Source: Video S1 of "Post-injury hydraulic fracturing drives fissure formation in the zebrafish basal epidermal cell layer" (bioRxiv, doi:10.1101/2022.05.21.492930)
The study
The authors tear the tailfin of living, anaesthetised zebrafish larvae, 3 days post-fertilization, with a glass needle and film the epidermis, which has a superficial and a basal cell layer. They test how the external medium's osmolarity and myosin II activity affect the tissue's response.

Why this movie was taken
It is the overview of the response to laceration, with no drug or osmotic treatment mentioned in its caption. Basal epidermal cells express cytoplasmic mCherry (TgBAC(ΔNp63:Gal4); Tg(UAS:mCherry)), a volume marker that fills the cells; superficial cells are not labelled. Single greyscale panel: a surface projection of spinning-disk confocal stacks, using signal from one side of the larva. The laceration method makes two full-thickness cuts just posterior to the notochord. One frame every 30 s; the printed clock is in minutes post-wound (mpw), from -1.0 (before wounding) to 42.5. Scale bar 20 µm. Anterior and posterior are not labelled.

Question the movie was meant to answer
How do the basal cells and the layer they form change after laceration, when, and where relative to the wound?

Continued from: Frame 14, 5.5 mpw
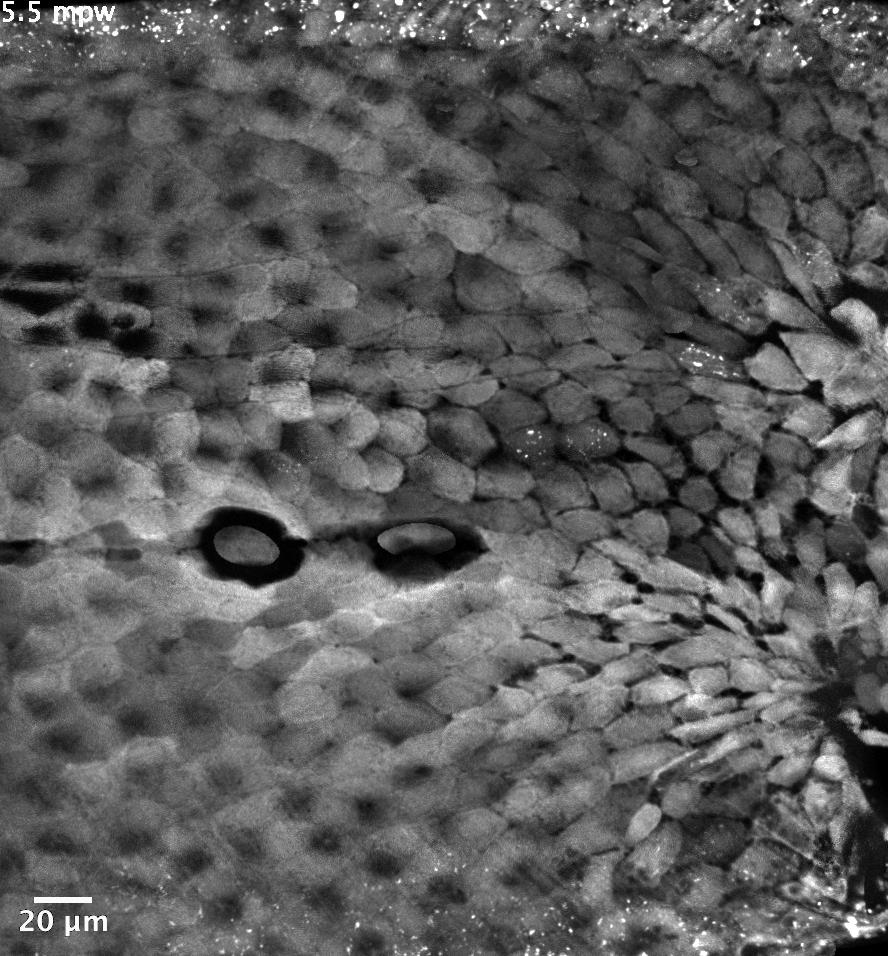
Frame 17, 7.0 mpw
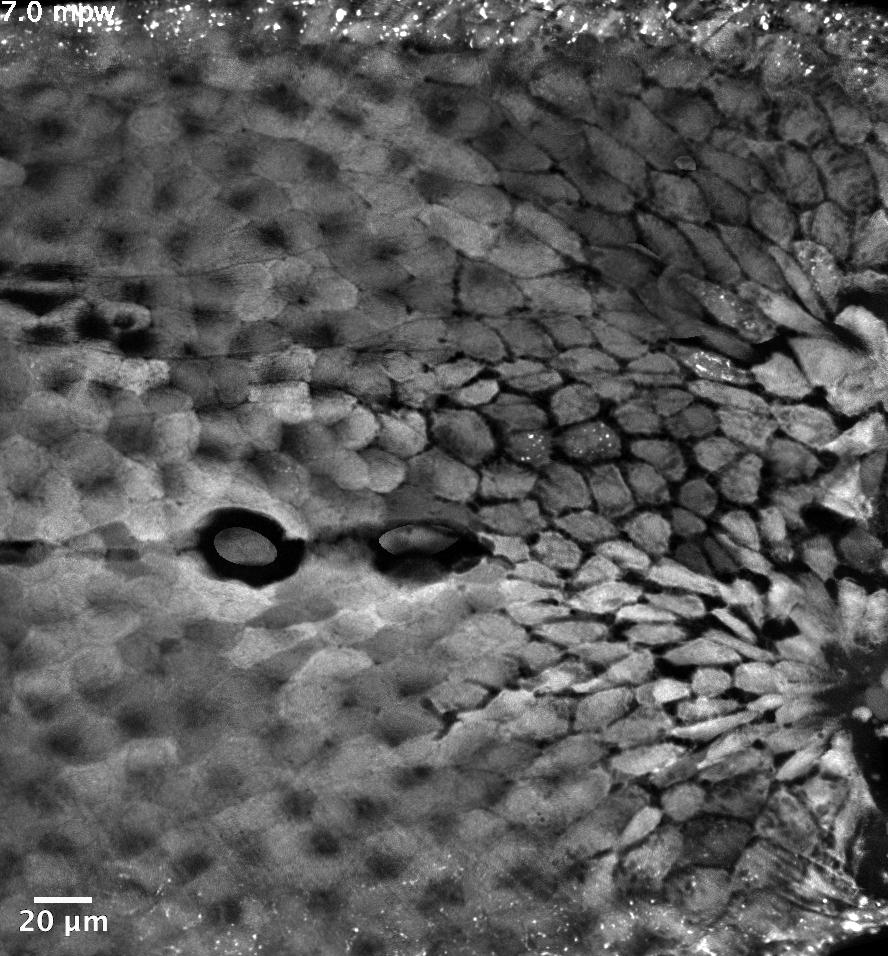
The basal layer has almost stopped advancing, while cell separation spreads anteriorly. The dim landmark and puncta-bearing cells stay within about 2 µm of their earlier positions over 90 s, and cells beside the cuts move only a few micrometres. Meanwhile, clear spaces reach roughly 20-40 µm farther forward, past the puncta-bearing cells and to the second neuromast's posterior tip. They also outline more fin-fold cells, but the layer around the first neuromast stays close-packed.

Because cell centres hold still as channels widen, each cell's projected footprint must be narrowing, which favours shrinkage, rounding or edge retraction over renewed stretching; cells could also become taller without losing volume. In companion movies of the same study, dextran added to the medium fills such spaces and isotonic medium largely prevents them, so entry of external fluid is the likeliest driver, though this movie does not report it. Newly exposed borders look beaded or serrated, probably where attachments persist between openings. A front moving through nearly stationary cells suggests a signal or fluid change spreading from the wound. Larger holes near both cuts also open, so local cohesion is weakening there.

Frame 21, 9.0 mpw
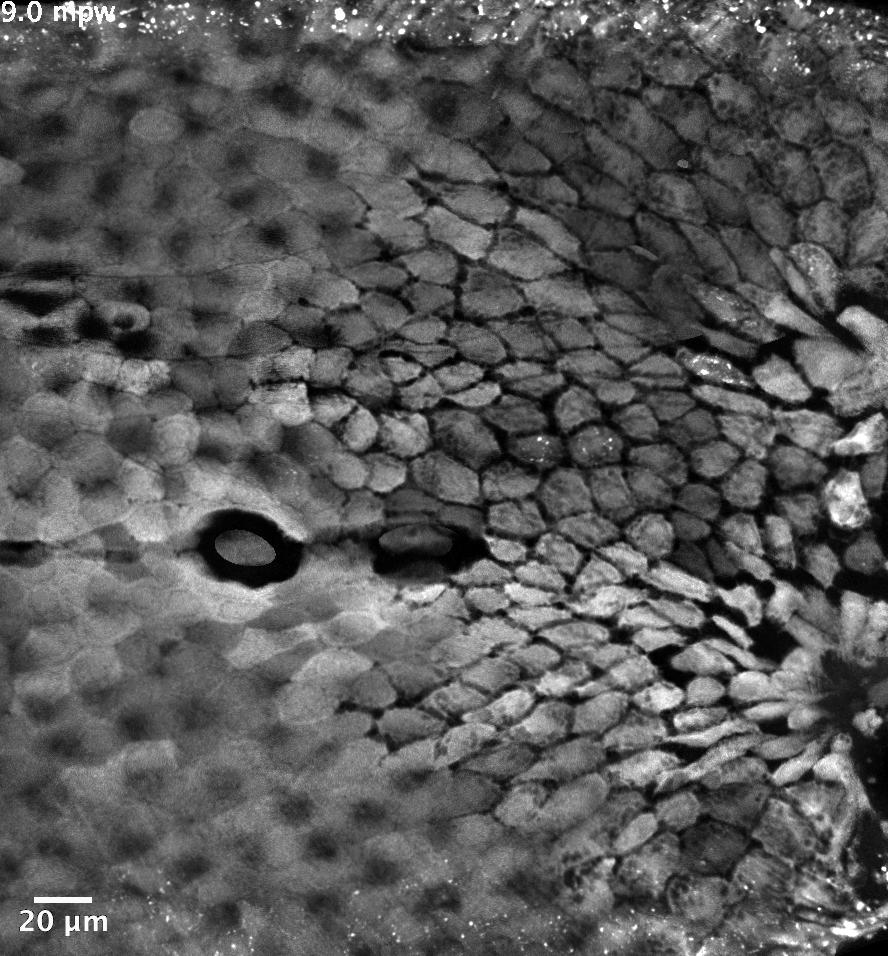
The basal layer is coming apart farther forward while cells barely travel. In the fin fold on both sides of the midline, the separation front advances roughly 30 µm in two minutes, about 15 µm/min, and close to the midline it almost reaches the level of the first neuromast. The skin immediately around that neuromast remains close-packed. The puncta-bearing cells shift only about 2 µm and the second neuromast holds still, so the front outruns the cells and cannot simply be carried by tissue flow. Fluid forced between cells, or a relayed signal causing cell edges to retract, would each fit; thin bridges left across new spaces suggest attachments yielding one by one.

Nearer the wound, the phases differ. In the tongue the spaces have stopped widening and some look thinner, a first hint of resealing, whereas behind the large gap they are still spreading, and larger holes there enlarge. The fin fold beside that gap also begins to slip back, 2-3 µm away from the midline, so the forward pull is easing. A bright angular cell at the tongue's edge rounds up, probably after losing attachments.

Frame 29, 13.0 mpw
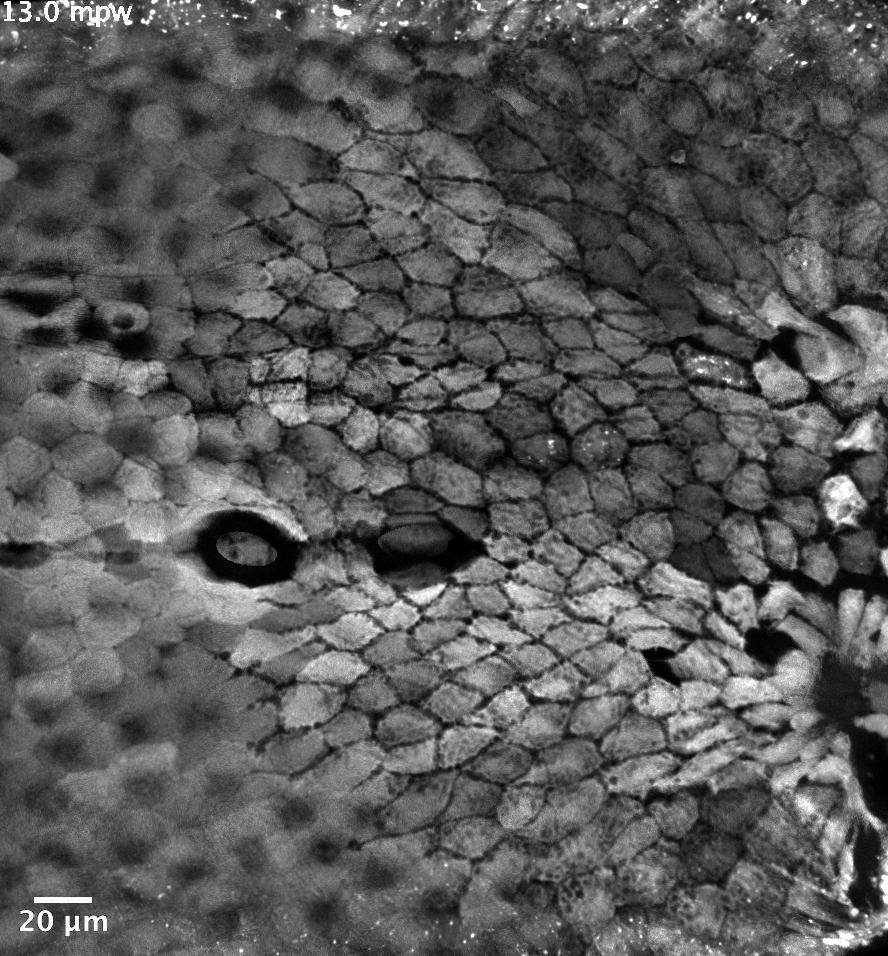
The basal layer is now separating anteriorly while partly closing up near the wound. Over four minutes the leading edge of the spaces advances about 35-55 µm in the fin folds, reaching past the level of the first neuromast on both flanks, though more slowly than before. Cells against that neuromast remain mostly close-packed. The puncta-bearing cells move only about 1-2 µm, so the front again passes through nearly stationary cells.

Behind the large gap, resealing begins. Slender cells broaden and meet their neighbours, and channels shrink to seams and small pockets at cell corners, although spaces farther forward stay open. The two larger holes persist, but become more compact. Dark, round, mCherry-free inclusions also appear inside cells near both cuts; they are probably vesicles, since in a companion movie such inclusions carry an endosomal PI3P reporter. They suggest that cells are swallowing fluid or membrane from the spaces.

Cells that separate and then refit have probably kept their capacity to adhere; in another companion movie, E-cadherin stays at junctions throughout. The fin folds also ease 2-3 µm back from the cuts, which may release stretch and help the cells broaden.

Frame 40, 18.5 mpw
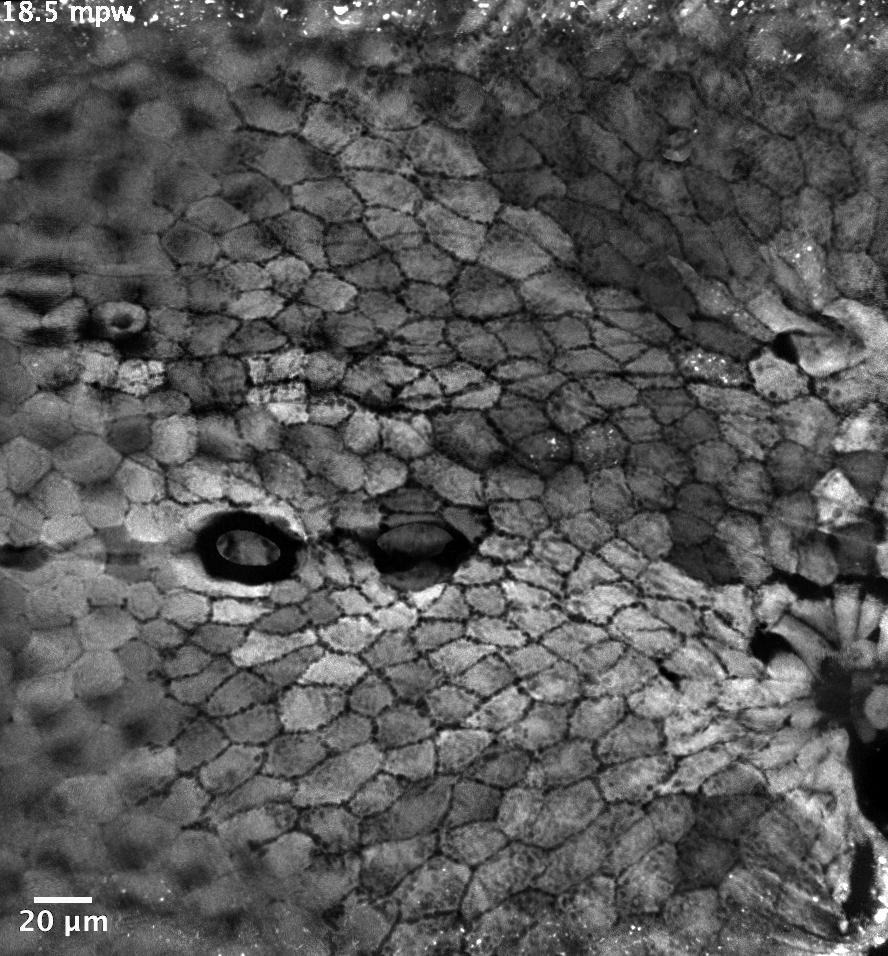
The basal layer is still loosening anteriorly while it knits together near the wound. The separation front slows unequally over 5.5 minutes: it gains only about 10-20 µm in the fold beyond the slit, but 30-50 µm in the fold behind the large gap. The puncta-bearing cells and neuromasts stay within about 1 µm, so the front still passes through stationary cells. Serrated borders now reach cells beside the first neuromast, so that area was delayed rather than exempt. A signal or fluid pulse that weakens with distance would fit the slowing.

Behind the front, many channels shrink into strings of tiny dark pockets, probably fluid between re-formed contacts. Behind the large gap, one hole narrows to a slit and its neighbour shrinks slightly, while the dark space beside the bright-speckled cell near the slit shrinks but stays open. Round dark inclusions remain inside cells there, consistent with uptake of fluid. Local re-spreading, drainage or uptake probably does the closing, because collective migration has reversed: tissue near the cuts drifts about 1-2 µm back, the large gap's margin retreats several micrometres, and its visible opening begins to widen again.

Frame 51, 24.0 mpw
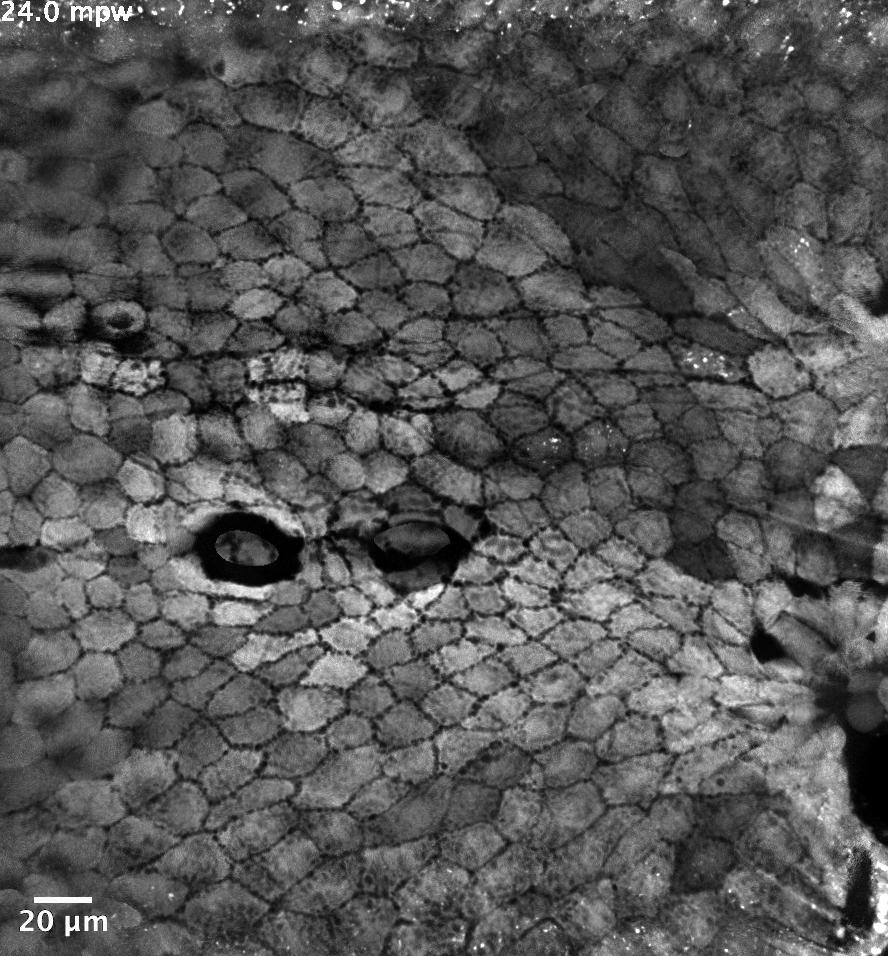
The basal layer is resealing near the wound, while loosening continues anteriorly through cells that stay put. Over 5.5 minutes, newly outlined, serrated borders appear roughly 30-40 µm farther forward in both fin folds; behind the large gap they reach the anterior limit of view, and they now outline cells anterior to the first neuromast. The front has therefore not died away. Neuromasts and puncta-bearing cells move no more than about 1 µm, so it still is not carried by tissue flow.

Between the wound and the front, continuous channels increasingly become rows of small, rounded pockets. Contacts probably re-form between them, trapping residual fluid, though attachments that never yielded, or vesicles lined up at cell edges, could give the same beaded pattern. Behind the large gap, the slit-like hole closes by about 23 mpw, whereas its larger neighbour persists. The space beside the bright-speckled cell now closes, and folded cells near the slit flatten into the sheet. Local re-spreading probably achieves this, because tissue beside the cuts drifts 1-2 µm back from them and the large gap widens slightly more.

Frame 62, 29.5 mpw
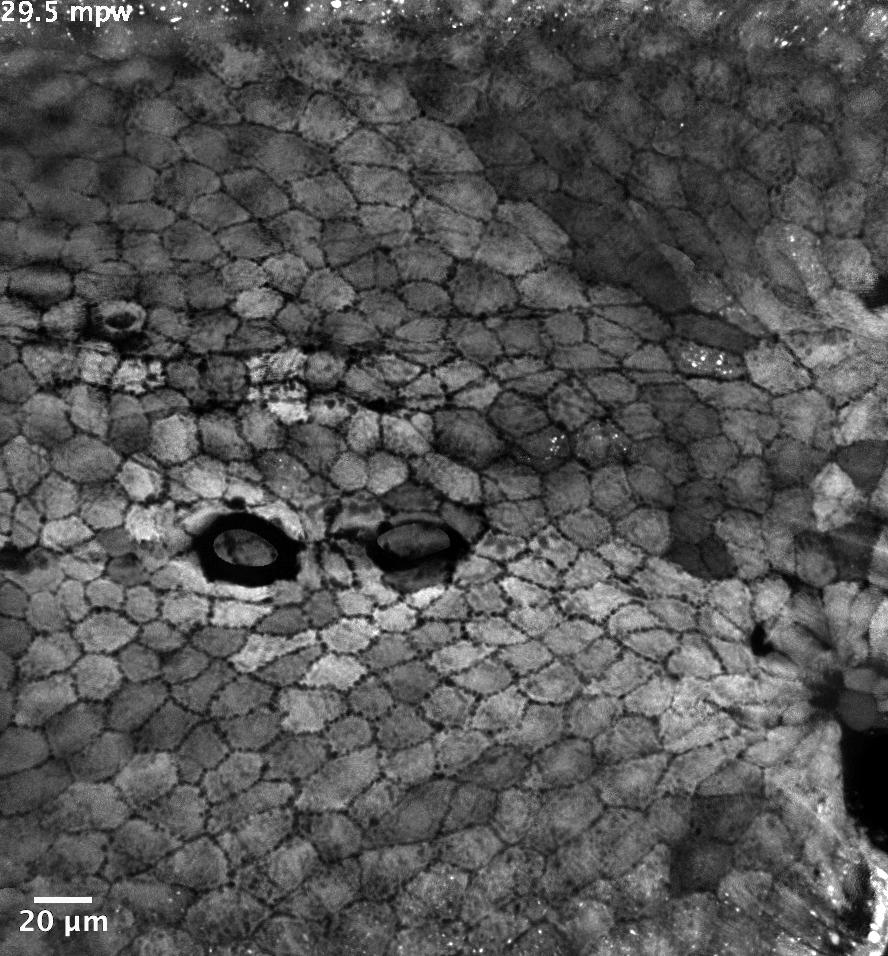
The basal layer is mainly consolidating: cells near the wound keep restoring contact, while faint loosening reaches the most anterior cells in view. The larger hole behind the big gap, which had persisted while its neighbour closed, now shrinks to roughly half its area, and the dark space between the tongue and the rosette narrows. The bordering rosette cells look broader, so local re-spreading probably fills these spaces. The big gap itself does not close: its margin eases back another 1-2 µm and its visible opening grows slightly.

Farther forward, beaded borders and small pockets outline cells well anterior to the first neuromast; in the fold beyond the slit they extend about 10-15 µm past their previous reach, and a new pocket opens against that neuromast. Changing focus may contribute there, but the neuromasts and puncta-bearing cells hold still, so tissue flow is not carrying the front. Between front and wound, many pockets persist with little change even as seams nearest the rosette fade. Final resealing is therefore slow, perhaps limited by clearance of trapped fluid or rebuilding of contacts.

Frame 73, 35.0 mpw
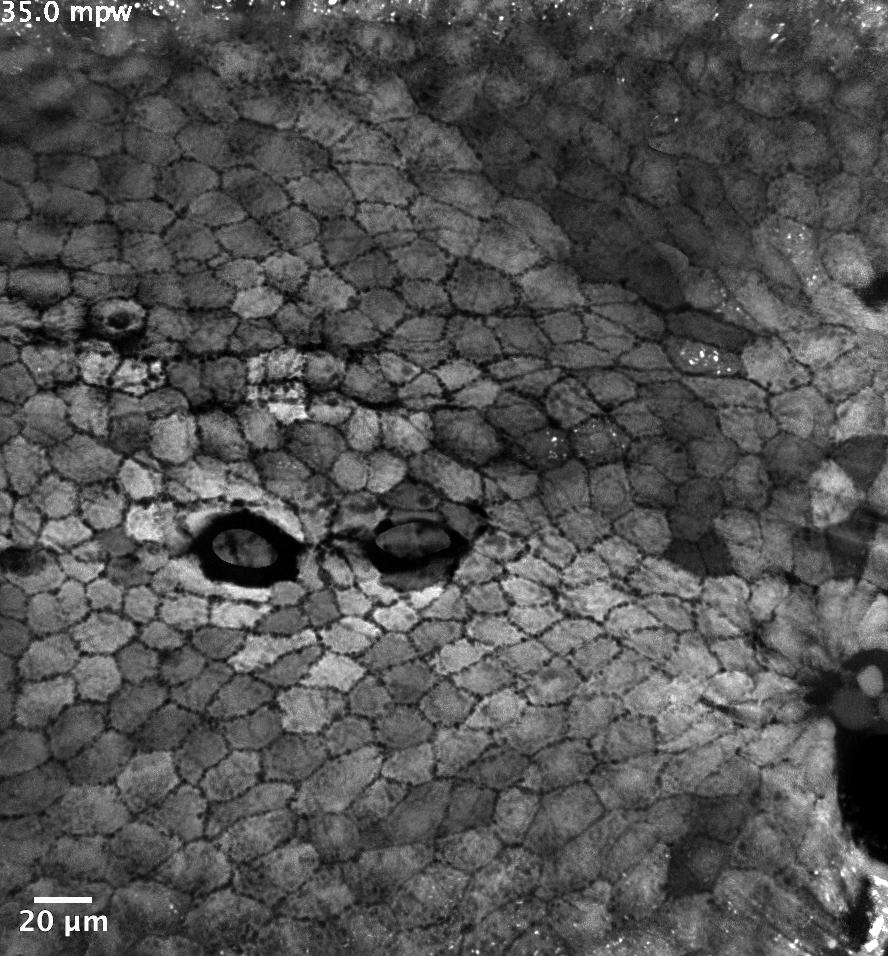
The basal layer keeps resealing near the wound, while the wound itself slowly widens rather than closes. The last large hole behind the big gap shrinks to a star-shaped point by about 32 mpw and is almost gone by 35. Surrounding cells fill it from several sides, so local re-spreading, or contraction around the hole, probably closes it rather than renewed advance of the sheet. Indeed, tissue near both cuts drifts about 1.5-2.5 µm back from them, and the big gap's visible opening grows by roughly a quarter, perhaps as the active forward pull relaxes.

Repair is not uniform. A narrow cleft among compressed cells just anterior to the big gap, already faint at 29.5 mpw, becomes clearer and persists, perhaps where folded or weakly attached cells slip apart. At the gap's apex, the rosette margin withdraws from the rounded cells by several micrometres, and one more rounded, brighter cell appears there; whether it was shed or brought into view is unclear.

Farther forward, beaded borders persist around stationary cells and neuromasts. The front has nearly reached the edge of view, so whether it continues beyond cannot be seen.

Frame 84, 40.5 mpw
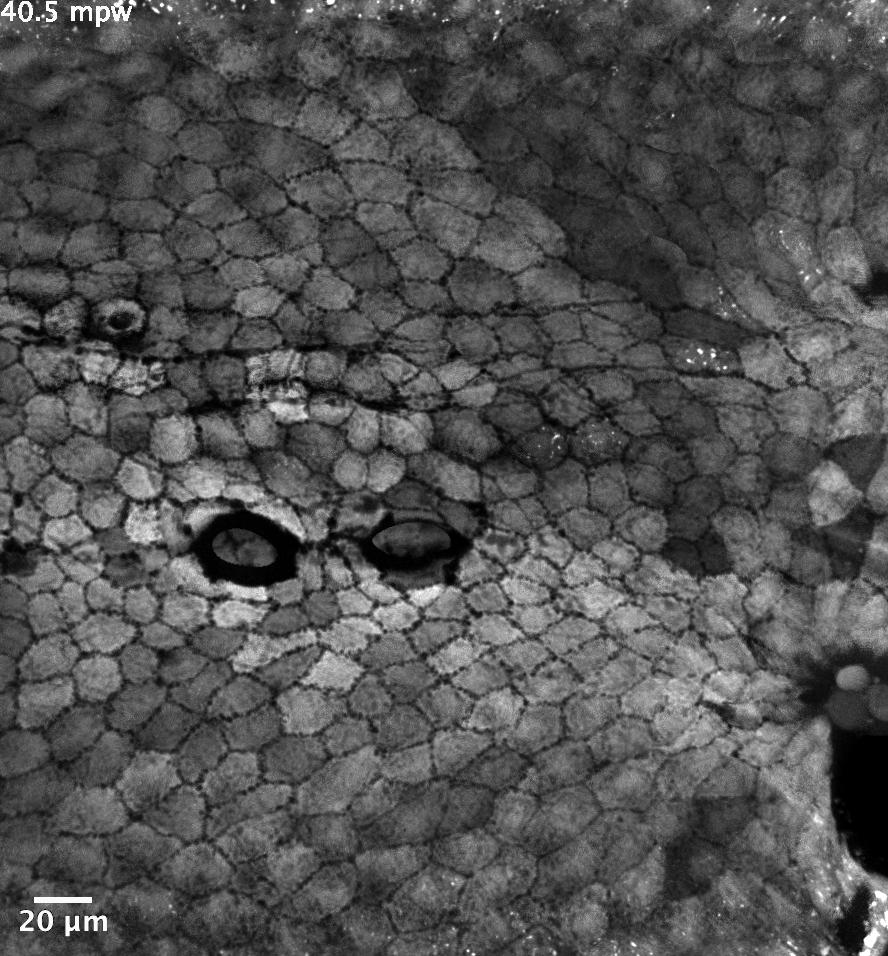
The basal layer slowly restores its contacts while tissue beside the wound eases back and the big gap widens. The puncta-bearing cells and neuromasts hold position within about 1 µm over 5.5 minutes, and the dim landmark cell drifts about 1 µm anteriorly, so no second bout of migration begins. Nearer the cuts the backward drift reaches 1-2.5 µm, and the gap's visible opening grows by another quarter. In parts of the fin fold, beaded borders fade into thinner seams, whereas pockets posterior to the second neuromast mostly remain. Contacts are probably re-forming as trapped fluid drains, though small focus changes also alter how clearly the borders show.

Near the big gap, repair is uneven. The last hole among the rosette cells persists as a small, puckered dark crease, so it has not fully sealed. The cleft in the compressed cells persists but changes shape between frames, which focus could explain as well as slipping contacts. At the apex, the dark space around the rounded cells widens and the rosette margin looks more fringed, consistent with its retreat. The rounded cells change shape and shift by several micrometres, so they are probably only loosely attached.

